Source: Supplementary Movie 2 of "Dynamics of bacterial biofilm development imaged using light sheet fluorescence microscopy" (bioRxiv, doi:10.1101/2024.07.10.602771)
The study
The authors combine a light sheet fluorescence microscope with a microfluidic system to film bacterial biofilms continuously. They study Staphylococcus aureus and Pseudomonas aeruginosa, alone and together, and test the effect of added substances.

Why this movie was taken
It is the basic description of P. aeruginosa (BAA-28) growing alone. The cells carry a plasmid expressing msfGFP, induced by 3-methyl benzoate (green, cells). BOBO-3 stains extracellular DNA (blue). Cells were injected into a clear FEP tube of 300 µm inner diameter at 37 °C and left for 4 h; unattached cells were then washed away with MIX6 medium, which was pumped slowly through the tube. Images were taken every 30 min for 48 h. There is a single panel, opening with a title card; a clock in hours is printed at lower right. The matching figure shows maximum intensity projections; the movie legend does not say whether this is one. No scale bar is visible in the frames supplied.

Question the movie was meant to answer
How do the amount and arrangement of P. aeruginosa cells and extracellular DNA on the tube wall change over time, if at all?

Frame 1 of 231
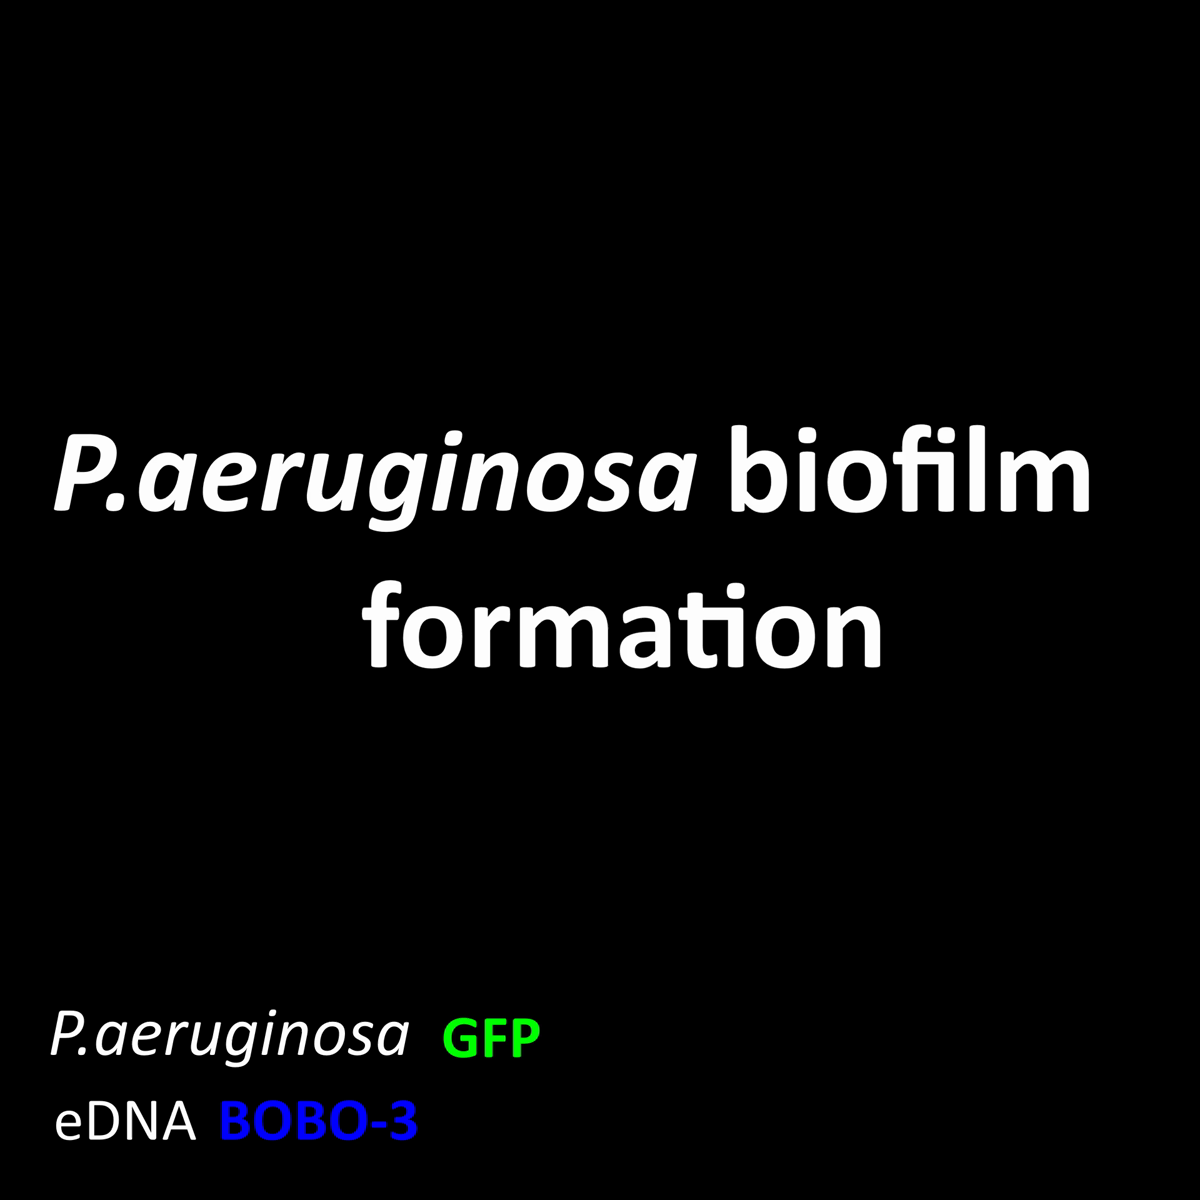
Pseudomonas aeruginosa is a motile, rod-shaped bacterium that can settle on a surface and build a biofilm, a community held in secreted matrix. In other work, its cells attach by flagella and type IV pili, then rising cyclic-di-GMP suppresses swimming and promotes matrix production, so that dividing cells stay together as microcolonies. Extracellular DNA, released largely by lysing cells, binds matrix polysaccharides such as Pel and helps hold neighbours together.

Here the bacteria live on the wall of a narrow tube at 37 °C, where slow flow brings nutrients and carries away loosely held cells. Biomass on the wall therefore reflects growth and attachment set against detachment. msfGFP reports cells that hold the plasmid and express it; its brightness also depends on inducer and on oxygen, which the fluorophore needs to mature. BOBO-3 hardly crosses intact membranes, so it should mark released DNA, but also DNA inside dead, leaky cells. The experiment asks how both populations change over 48 h.

This frame is a title card naming the two markers, so it shows no bacteria. From the protocol, imaging should begin with cells that held on through 4 h of settling and the wash; their density and any early DNA remain to be seen.

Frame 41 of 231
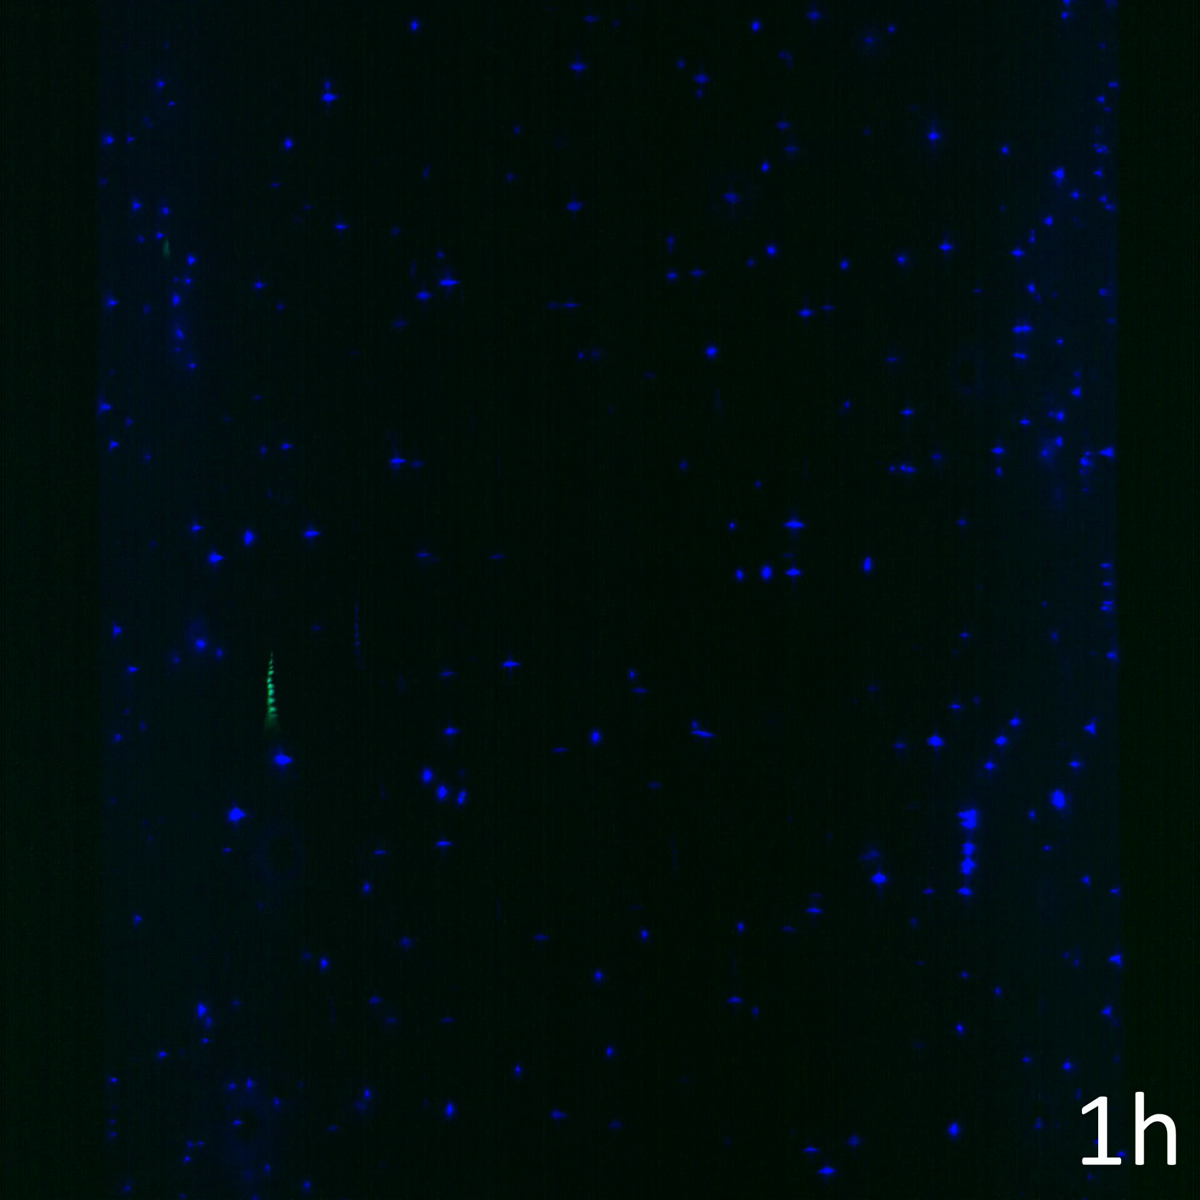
At 1 h the tube wall carries scattered DNA-positive specks but no visible biofilm. BOBO-3 marks many separate, compact spots, single or in groups of a few, with no continuous film or network between them. Taking the tube's 300 µm bore as a ruler, most are only a few micrometres across, so they are probably dead, leaky cells or DNA stuck to individual cells or small clumps, rather than spread matrix. In other work, some P. aeruginosa cells burst within about an hour of settling and release their DNA on the surface (PMC4834629). Some crowding along the tube's sides is expected where the curved wall is viewed nearly edge-on.

Almost no msfGFP is visible, so these spots cannot be read as a count of living bacteria. Either few live cells stayed after the wash, or attached cells have not yet made enough mature msfGFP to show. The one clear msfGFP signal is a beaded streak along the tube axis that carries BOBO-3 as well, perhaps a small clump of live and leaky cells drifting with the flow while successive planes were recorded.

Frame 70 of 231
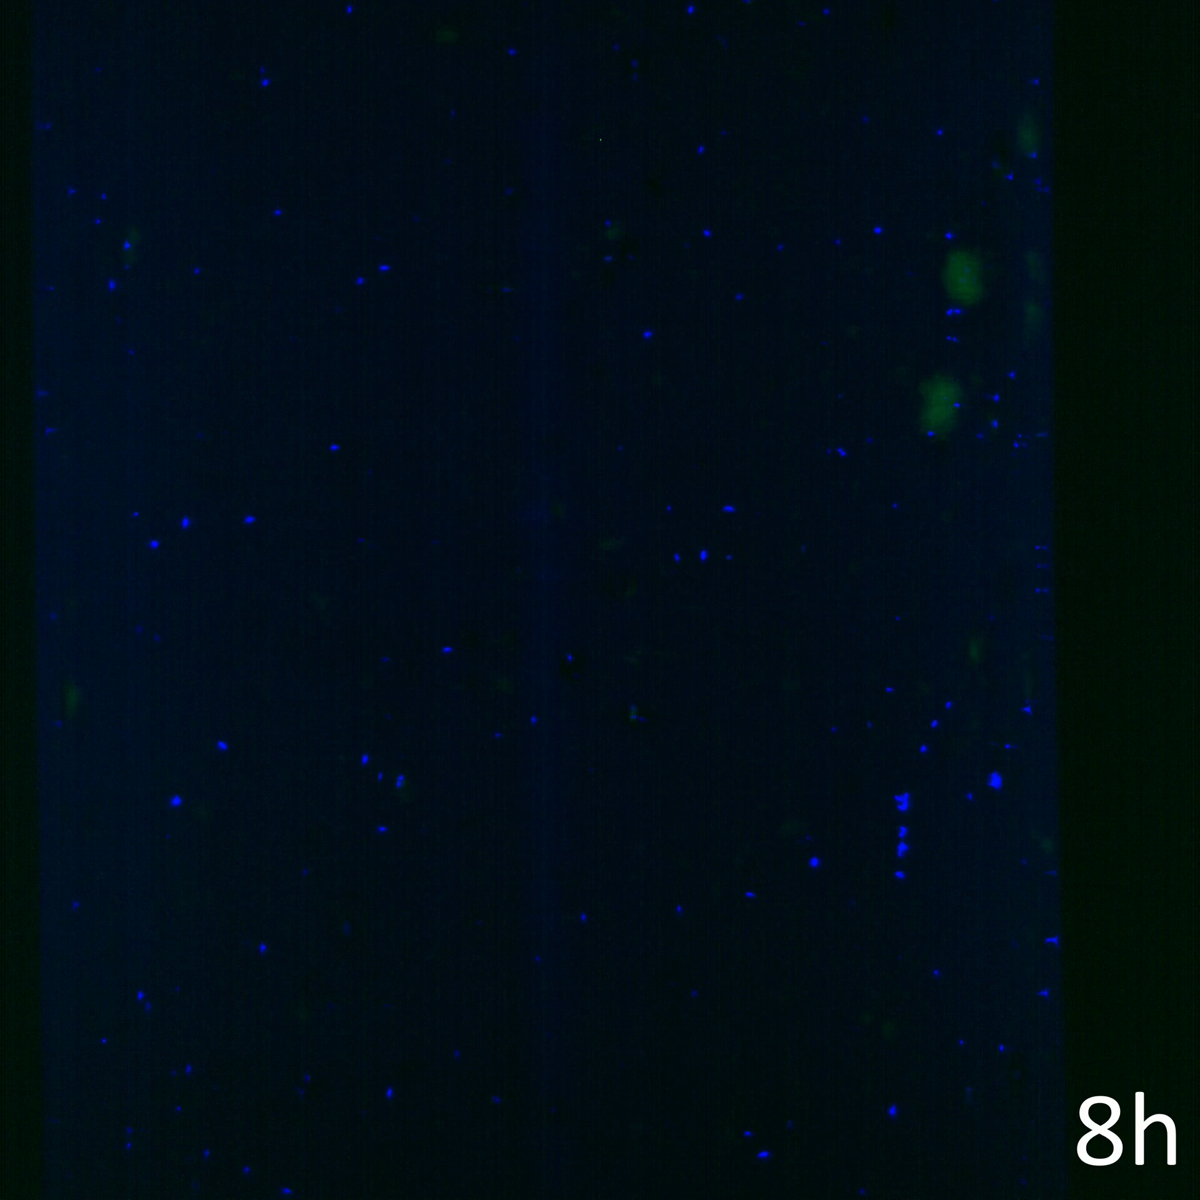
Live P. aeruginosa are now growing into microcolonies at fixed sites on the wall. The two largest, close to one side of the tube, are barely detectable at 4 h, distinct by 6 h, and by 8 h reach about 15 µm by the tube-bore ruler. Their detectable area grows about twofold per hour while they are faint and about 1.5-fold per hour by 8 h. They stay in place throughout, which fits daughters held together after division better than cells settling at random. Rising msfGFP expression probably exaggerates the early part of this growth. Fainter patches elsewhere suggest that other founders started later, divide more slowly or express less reporter.

The BOBO-3 spots, by contrast, keep the same pattern without growing, and many fade or disappear, supporting dead cells or stuck DNA left from seeding. The microcolonies arise beside or away from them and show no clear internal DNA signal, so abundant eDNA does not seem to precede this early growth. The diffuse BOBO-3 rise in the lumen could be dye background as much as dispersed DNA.

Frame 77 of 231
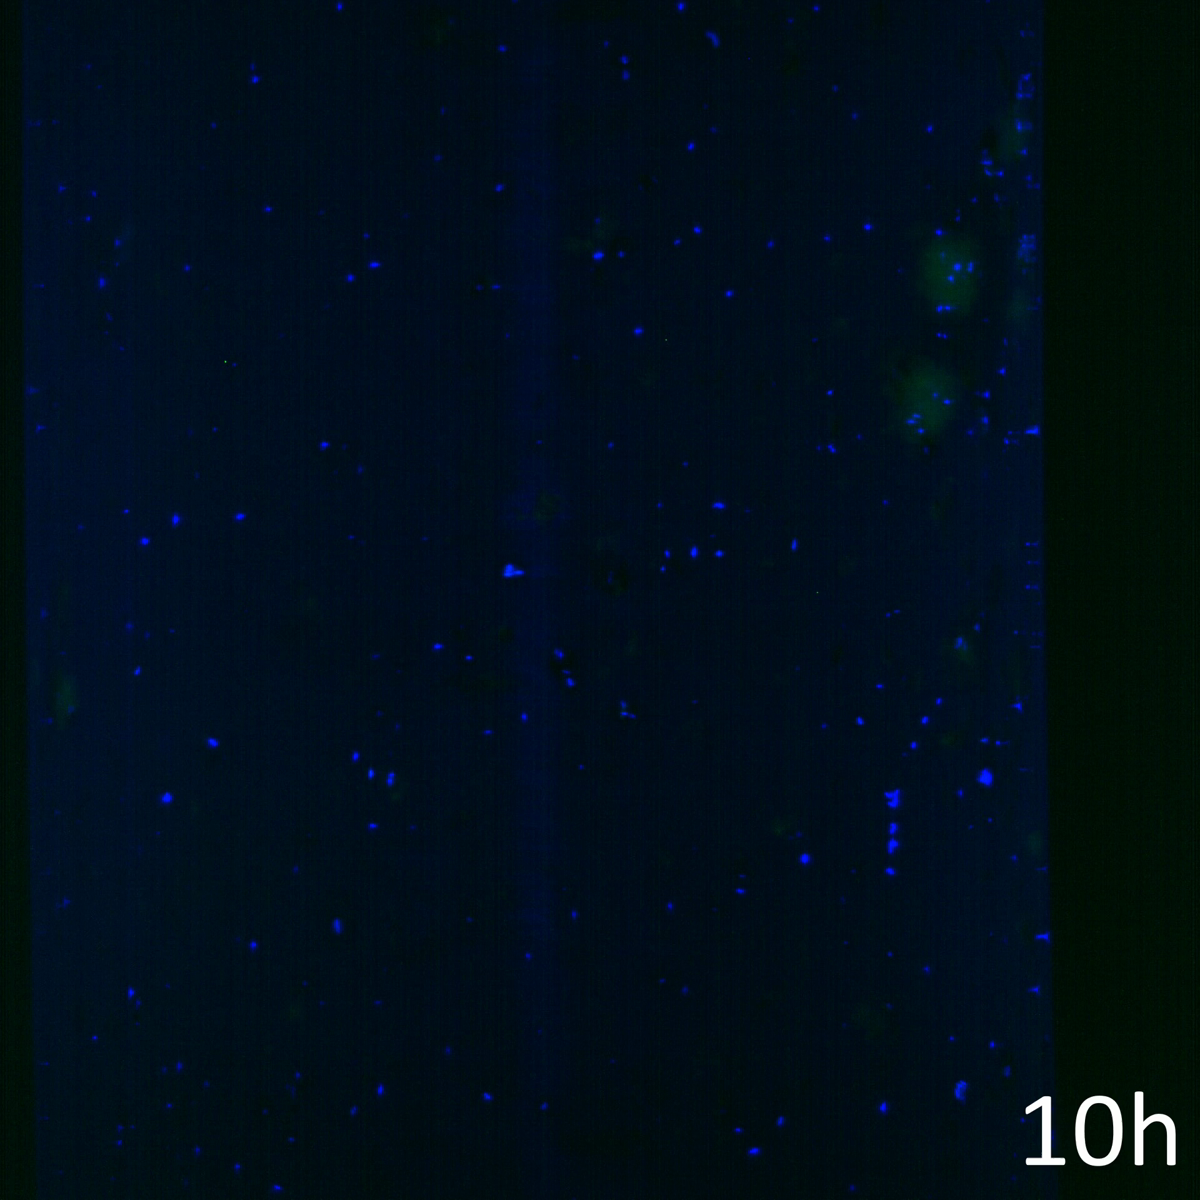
DNA-positive material now appears inside the growing microcolonies. In the two largest, BOBO-3 specks become evident around 9 h and form clusters of several by 10 h, and a smaller msfGFP patch farther along the same side also gains one. Some cells there have probably died or become leaky, exposing DNA that could later bind neighbours. The signal is still punctate, so it does not show a spread eDNA matrix. Because new specks also appear on the wall away from colonies, the colonies may instead be trapping drifting dead cells or DNA. The older seeding spots stay in place but brighten about twofold, so better dye supply or detection may also be bringing weak DNA into view. Detectable DNA therefore follows visible colony growth here, though weaker DNA could have been present earlier.

The two colonies increase their projected area about 1.5- to 2-fold over 2 h, somewhat slower than before, and their edges become more diffuse, perhaps as cells spread or loosen. Their msfGFP dims between 8 and 9 h, but other patches fade simultaneously, pointing to a shared change in expression, oxygen or imaging rather than cell loss.

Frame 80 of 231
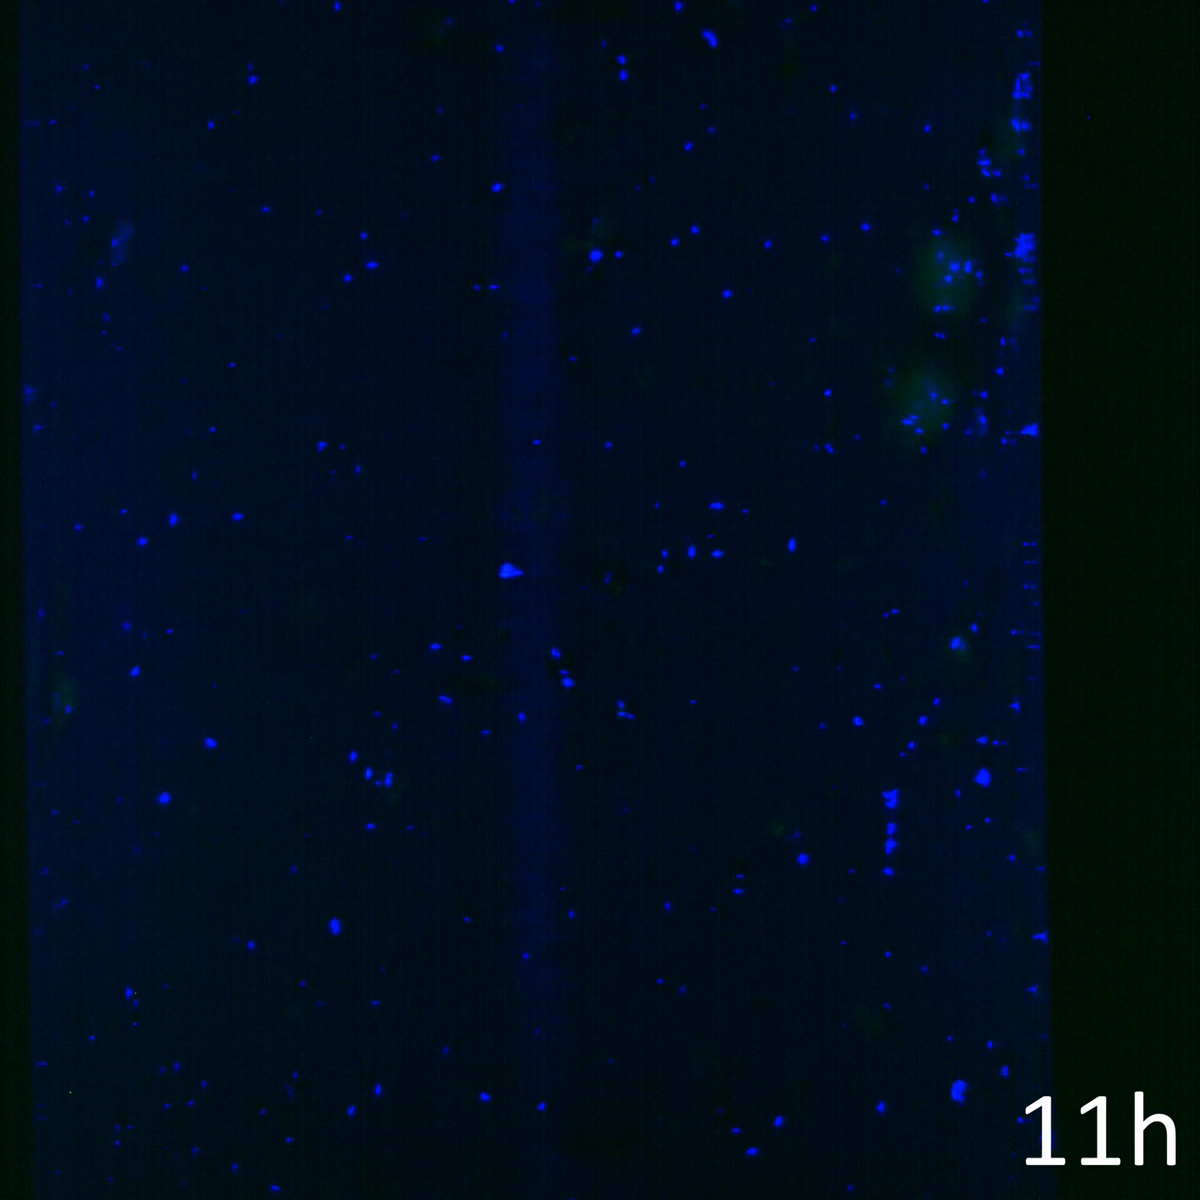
BOBO-3-accessible DNA rises across the whole wall at once, inside the colonies and away from them, while the live microcolonies keep growing slowly. In the single half-hour step from 10 to 11 h on the clock, old seeding spots about double in brightness without moving, new faint ones appear, and the BOBO-3-positive area inside each of the two large microcolonies more than doubles. Because old and new sites rise together, much of this is probably greater dye supply or a change in detection; some added death or leakage inside the colonies, or captured debris, remains possible. DNA also thickens along the nearby side wall, and a faint msfGFP patch near the opposite side now carries a more diffuse BOBO-3 haze, a possible first hint of spread eDNA.

The two colonies keep their sites and enlarge by about 5–20%, depending on where their dim edges are drawn, so growth has not clearly stalled. Their msfGFP weakens, as it does in several other patches. With no colony visibly detaching, lower expression, oxygen or inducer supply, or imaging could explain this as well as loss of live cells.

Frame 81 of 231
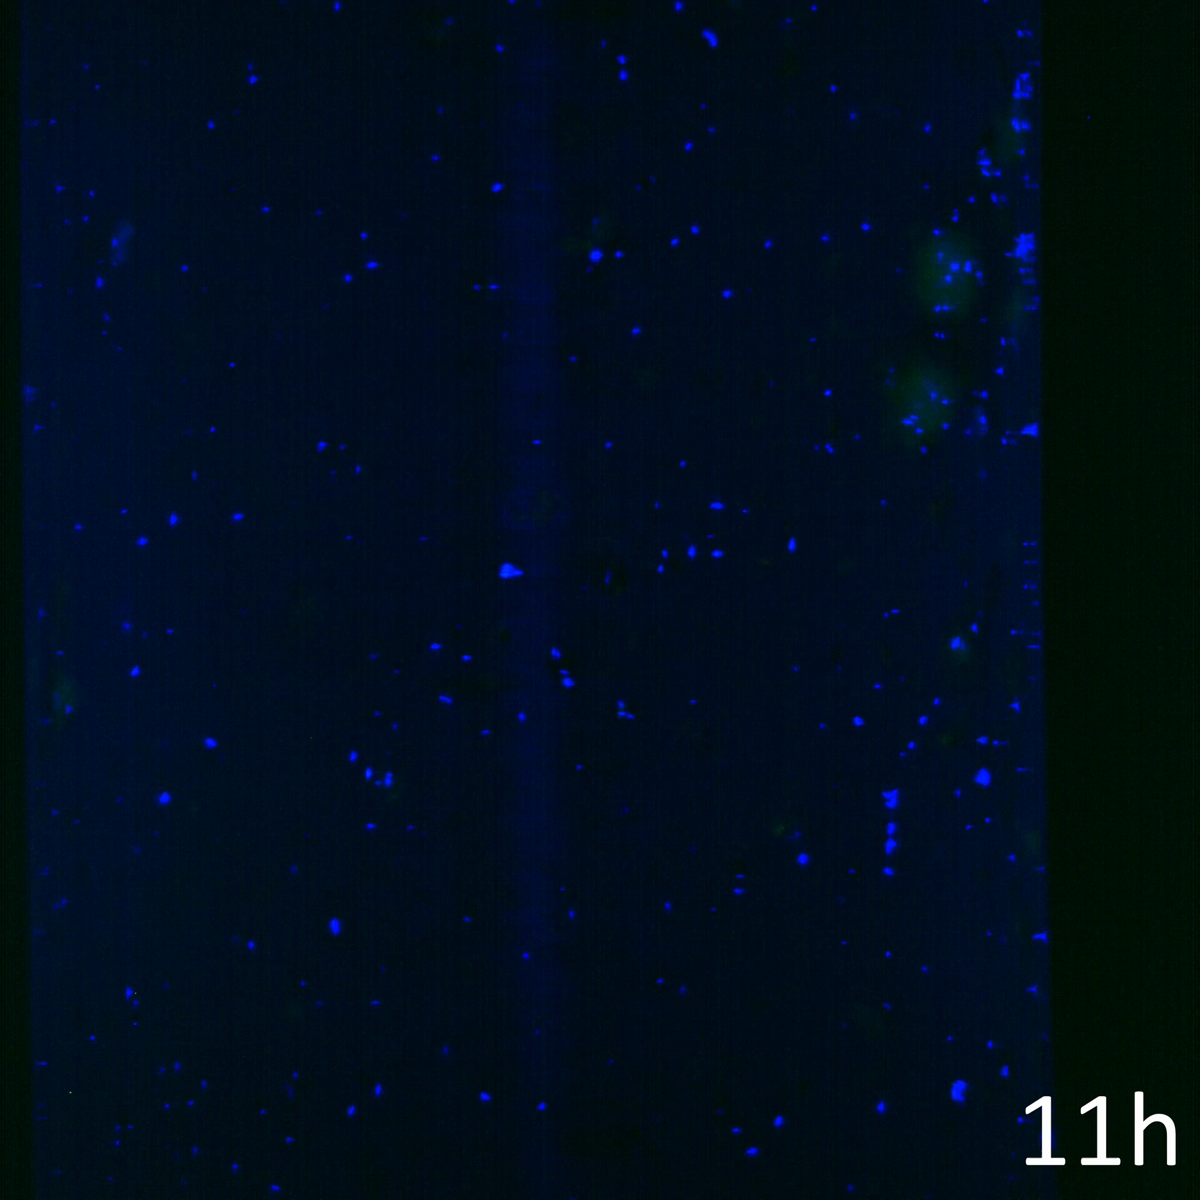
The biofilm shows no resolvable change here: the clock still reads 11 h, and the two large microcolonies keep their sites, extent and soft outlines, with the same BOBO-3 specks inside them. The DNA-positive spots across the wall and along its sides also match one for one, with no convincing gain or loss. The msfGFP looks at most marginally stronger in the colonies, too slight to read as recovered expression or growth.

With no clock advance, this is probably the same time point shown again, so the stillness says little about whether the bacteria are growing, dying or detaching. It also cannot settle whether the msfGFP dimming and BOBO-3 brightening before 11 h came from the cells or from detection; that needs a later time point.

